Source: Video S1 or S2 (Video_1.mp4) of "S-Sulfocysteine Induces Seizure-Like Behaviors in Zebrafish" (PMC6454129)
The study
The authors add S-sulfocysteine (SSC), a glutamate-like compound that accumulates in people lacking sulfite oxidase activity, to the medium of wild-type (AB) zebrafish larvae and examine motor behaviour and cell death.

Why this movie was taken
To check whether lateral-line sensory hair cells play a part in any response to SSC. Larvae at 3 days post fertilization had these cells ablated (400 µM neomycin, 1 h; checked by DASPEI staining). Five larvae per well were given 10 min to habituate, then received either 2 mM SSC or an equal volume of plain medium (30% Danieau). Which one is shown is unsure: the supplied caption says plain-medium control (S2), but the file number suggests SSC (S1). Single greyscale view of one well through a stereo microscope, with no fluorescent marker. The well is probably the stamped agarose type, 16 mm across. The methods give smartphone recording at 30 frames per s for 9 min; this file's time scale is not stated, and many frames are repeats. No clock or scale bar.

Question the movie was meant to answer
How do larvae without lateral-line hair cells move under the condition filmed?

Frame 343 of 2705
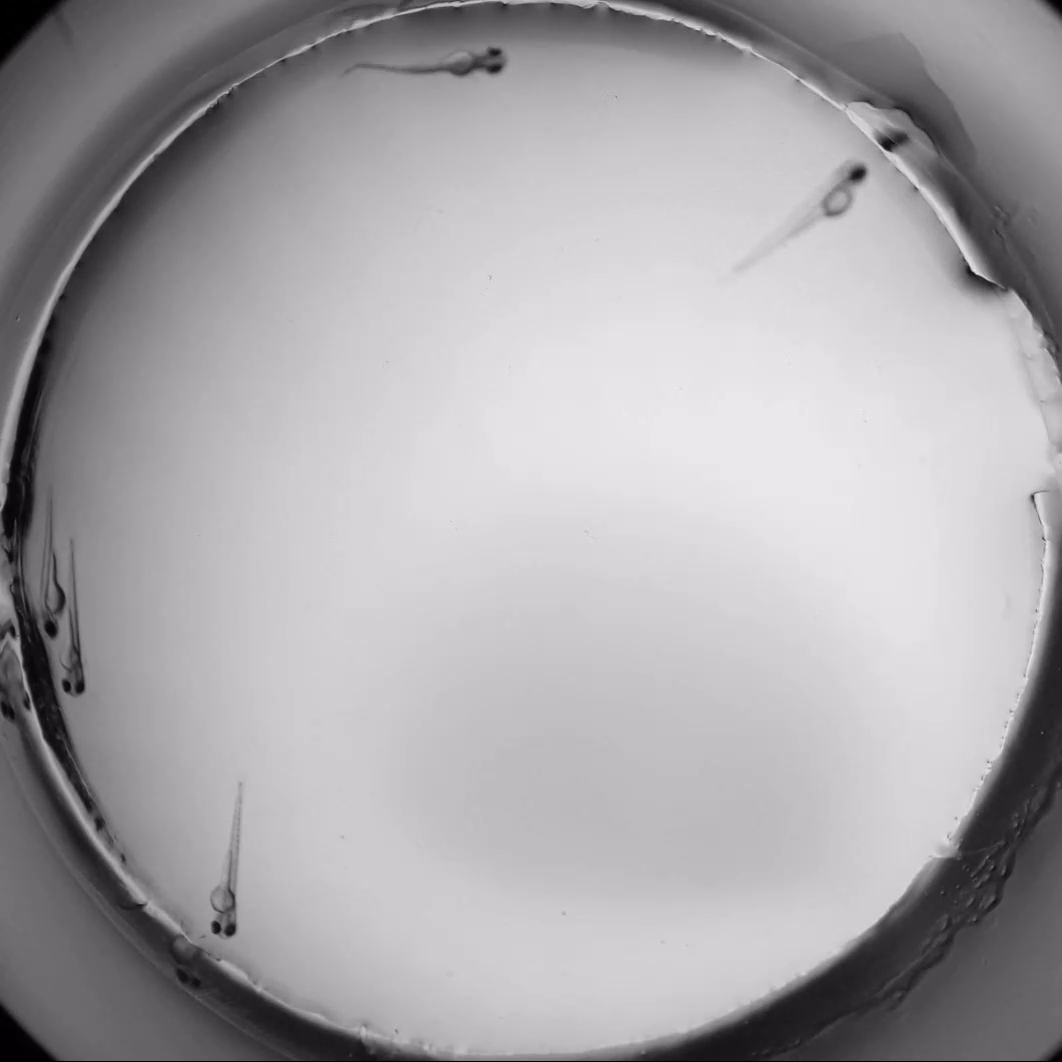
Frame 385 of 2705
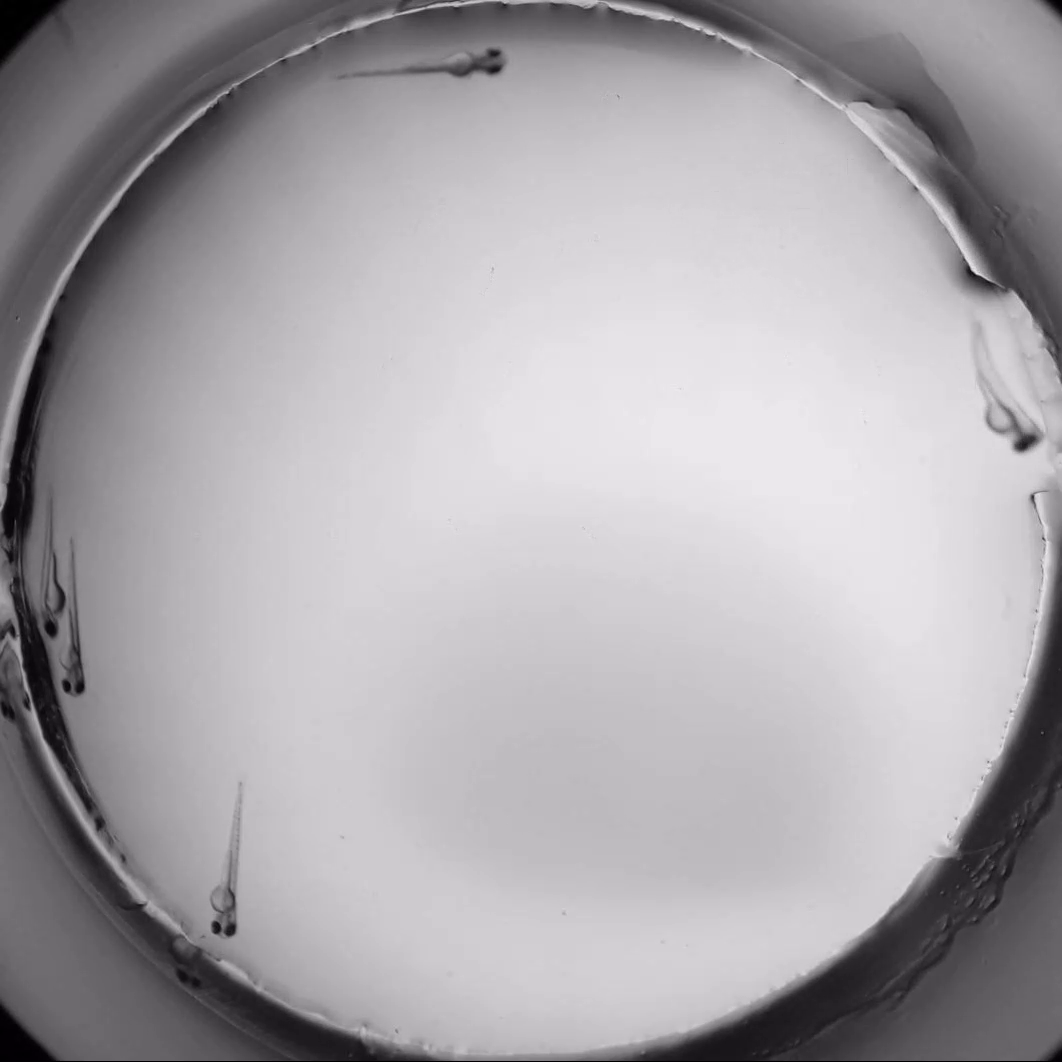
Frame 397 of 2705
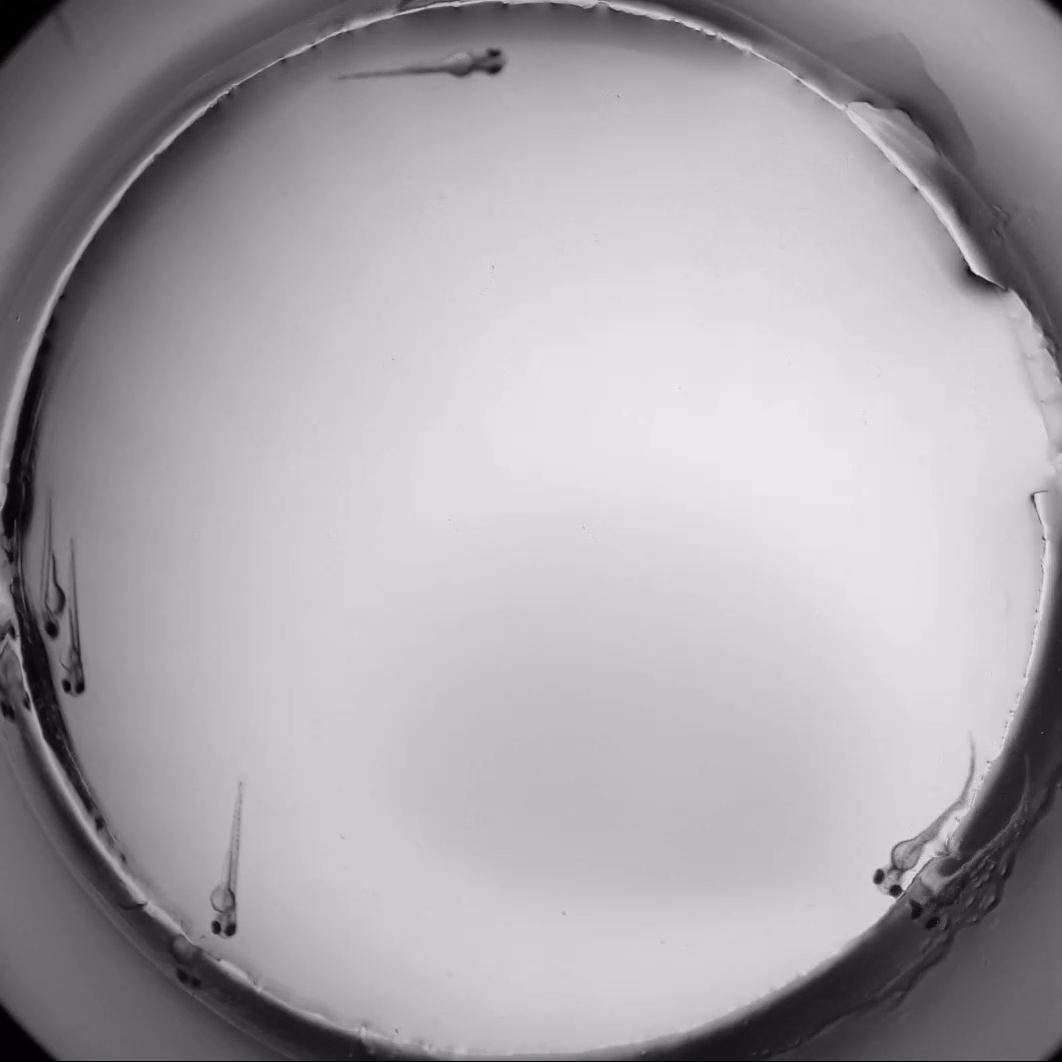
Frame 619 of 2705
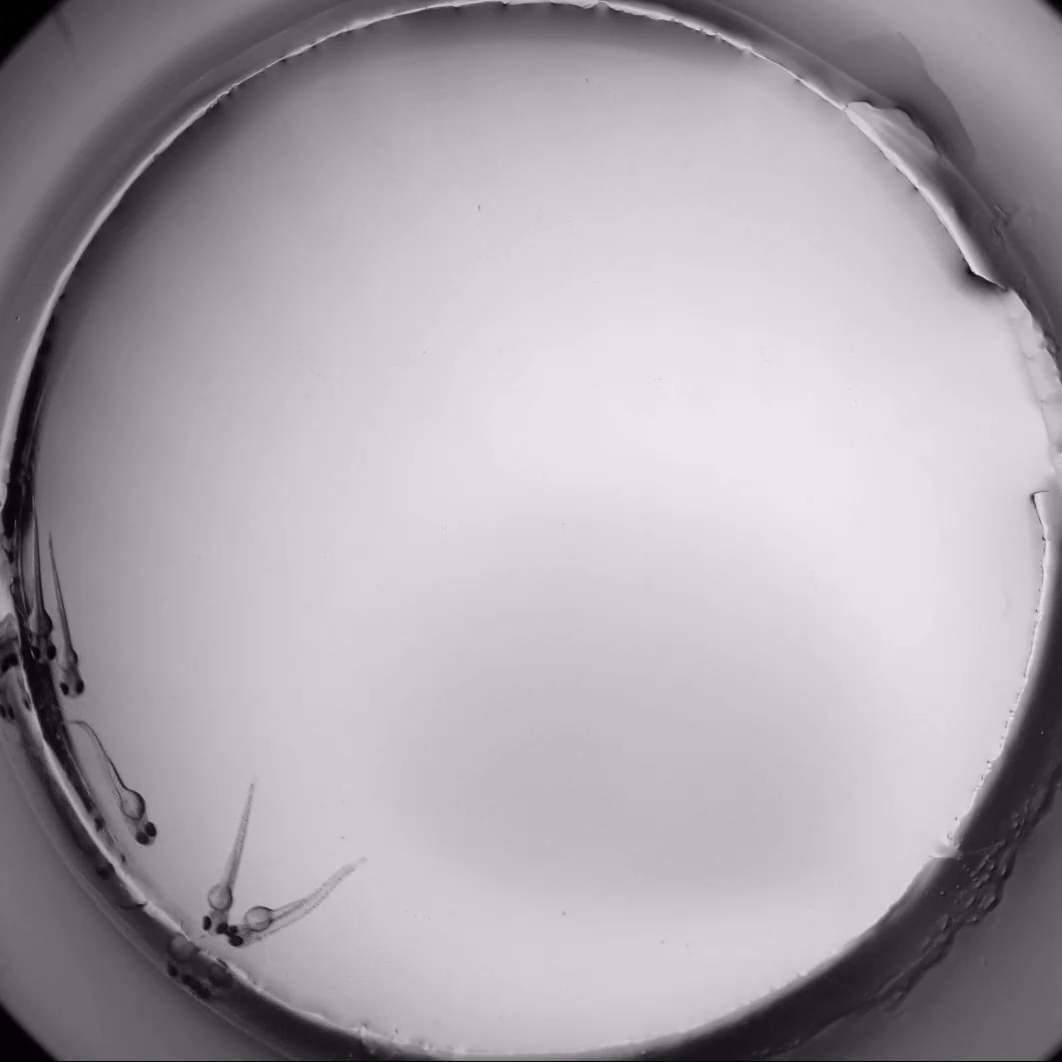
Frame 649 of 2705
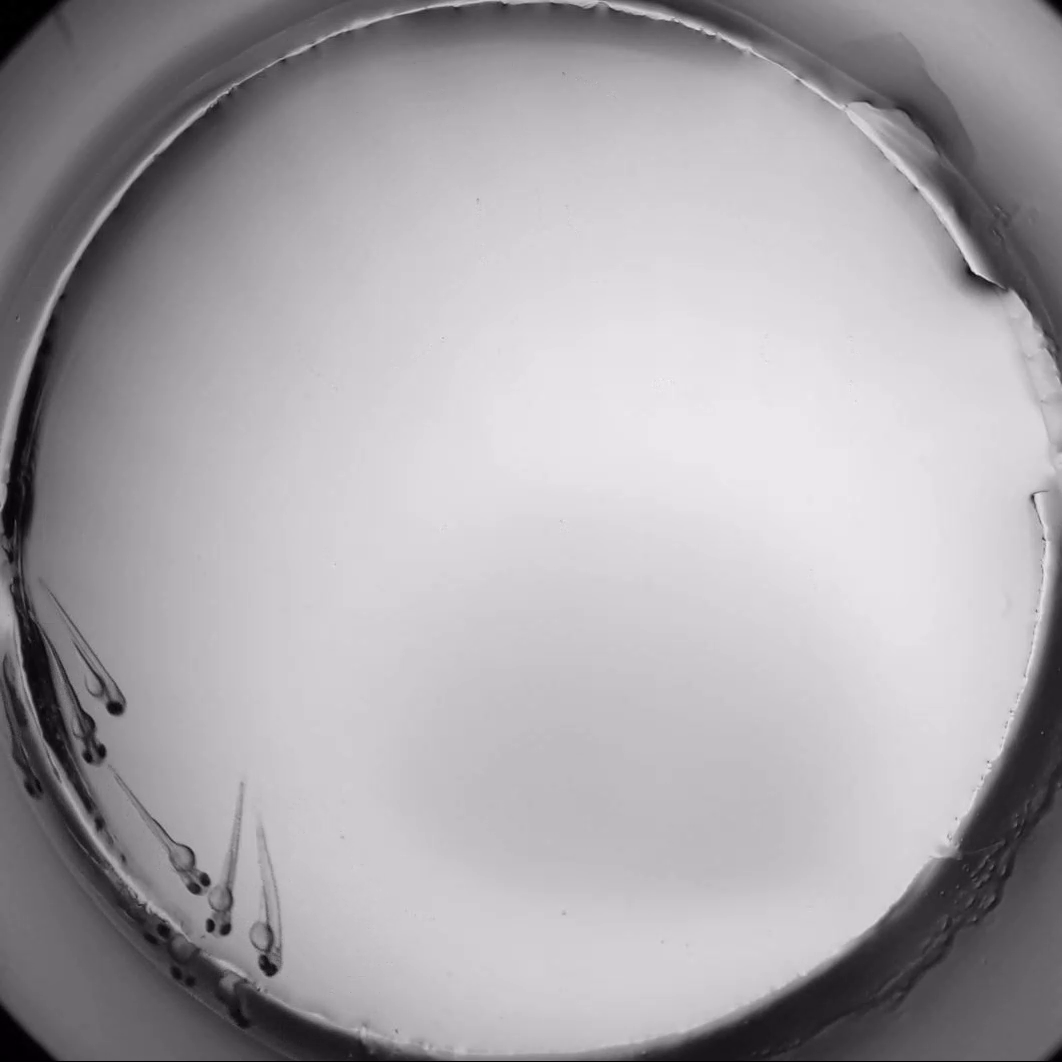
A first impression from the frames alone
One larva's contact responses weaken in steps, and it ends lying on its side. Seen: a swimmer runs into this larva at about 86 and it swims off to the wall. At about 1566 a close pass at its tail evokes a sharp turn on the spot. By 1852 a swimmer pushes it onto its side with no tail bend, and at 2596-2621 prolonged contact only rotates it passively. It rested upright for most of the first 1700 frames but shows one eye from 1852 to the end. It also never clearly swims without a neighbour close by, so evoked movement outlasts spontaneous drive. Inference: touch responsiveness and righting may fail together, as expected from fatigue, habituation, delayed neomycin toxicity or glutamate-like overexcitation followed by depression. With one animal and unmatched contacts, this is a lead only.

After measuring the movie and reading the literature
Resting fish larva tipped over; no stepwise decline
One zebrafish larva was bumped onto its side and stayed there, but it had already ignored five of five encounters before its last strong turn, so its touch response did not fade step by step; whether it had lost the ability to right itself was not tested.

The claim is that one larva's touch response fades in steps until it lies, unrighted, on its side. The tests this needs, matched touches, a righting test and untreated larvae, cannot be run: there is one film and one animal. The events named are largely real; the trend is contradicted.

The larva resting in the centre is met by a swimmer at frame 86 and swims to the lower-left wall. There it stays, upright and straight, until a sharp bend at about 1566 turns it by about 100 degrees. The swimmer blamed for this is not seen to touch it. Between 1801 and 1806, earlier than the first reader wrote, a swimmer pushing at its head rolls it onto its side with a straight tail. It then lies at one angle until 2591, is turned 10 degrees by another larva at 2601-2631, straight-tailed, and stays so.

A decline needs early contacts to work and later ones to fail. Between 436 and 1241, before its strong turn, this larva was pressed head to head for some 200 frames, overlapped at the head, crossed at the tail, lain across at the trunk and passed at the tail tip. Five of five gave no escape. In all, two of nine encounters were answered: two of seven before the tip-over, none of two from it. That cannot be told from a low, unchanging chance. A twitch could fall between decoded frames; a swim away could not.

Side-lying is not special to it. At least two other bouts, at 656-801 and 1311-1411, ended in swimming. A still neighbour gave no escape in five of five overlaps. Passive tipping of a quiescent larva is the plainest reading; its cause is untested.

Some evidence goes the other way. This larva was rocked at 1466 and upright again by 1481, yet after 1806 it stayed down for a third of the file. The neighbour also ends tilted and still, and a third larva rests at the top wall, upright, through the second half. So three of five are still at the end. The well is otherwise busy, unlike the paper's control, and probably shows SSC. A seizure-related loss of posture is therefore a fair rival for the final third.

Such loss is already scored in larval convulsant tests (PMC7832091; PMC3549980). The source paper's text and viewed figures report no touch response or righting. What is left as new is only an untested possibility, so I score it low.

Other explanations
(a) Post-ictal or glutamate-like depression with loss of posture (about 30%). For: 3 of 5 larvae still late in the film, 2 tilted; movement of the well fits SSC (a crude linking of eye blobs gives about 420 mm summed over all larvae, reflections and flicker included, a check, against a control mean of 4.35 mm per larva); SSC larvae roll in Fig. S3. Against: non-response precedes the strong turn; 2 of 5 larvae still swim late; the top larva stays upright.
(b) Ordinary habituation (about 7%). For: repeated contact. Against: 5 non-responses are followed by a strong turn at 1566; no control.
(c) Delayed neomycin harm or dying larva (about 5%). Against: outline looks intact at 2701; heartbeat not readable, so not excluded.
(d) Escapes missed between decoded frames (about 3%). Axis before and after agrees within about 3 deg for the short contacts, so an escape swim is unlikely; a twitch is possible.

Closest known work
Nearest: PMC7832091 (opened, passages): PTZ-treated larvae, stage 3 scored as clonus-like seizures with single-sided or complete loss of posture. Same: a convulsing-assay larva on one side. Differs: other drug, no touch history, no long straight-bodied rest. Left as new: nothing shown; only the untested chance of a lasting non-righting state.
PMC6454129 (opened, source): same treatment; posture at rest and contact not scored. PMC3549980 (opened, passages): adult PTZ scores include sinking and loss of posture; it cites loss of posture for 1-3 s in larvae and suggests larval immobility may be tonic. PMC10849565 (opened, passages): lateral-line loss by copper at 7 dpf shrinks the swim bladder and larvae sink mildly; different age and toxin, no side-lying in the passages read. PMC10281257, PMC8625531, PMC5255535 (abstract openings only): lateral line and first bladder inflation; repeated neomycin at 3-4 dpf; glutamate-agonist hair-cell death.

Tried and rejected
Eye-blob head tracking jumped to the neighbour after about 626 and was discarded. Whole-body segmentation merged with the wall in most frames; used only for 1821-2591. Box frame-difference counts mix target and passers-by; used only to find contacts. Tail-axis fits in restricted boxes worked and do see the turn at 1566 and the tip at 1806. Linked-blob distance is crude, inflated by reflections and flicker, and used only against a control of a few mm. An earlier draft said three other larvae keep swimming to the end; re-reading the frames, only two do, and the likelihood of depression was raised. Playback rate unknown, so no seconds are claimed.

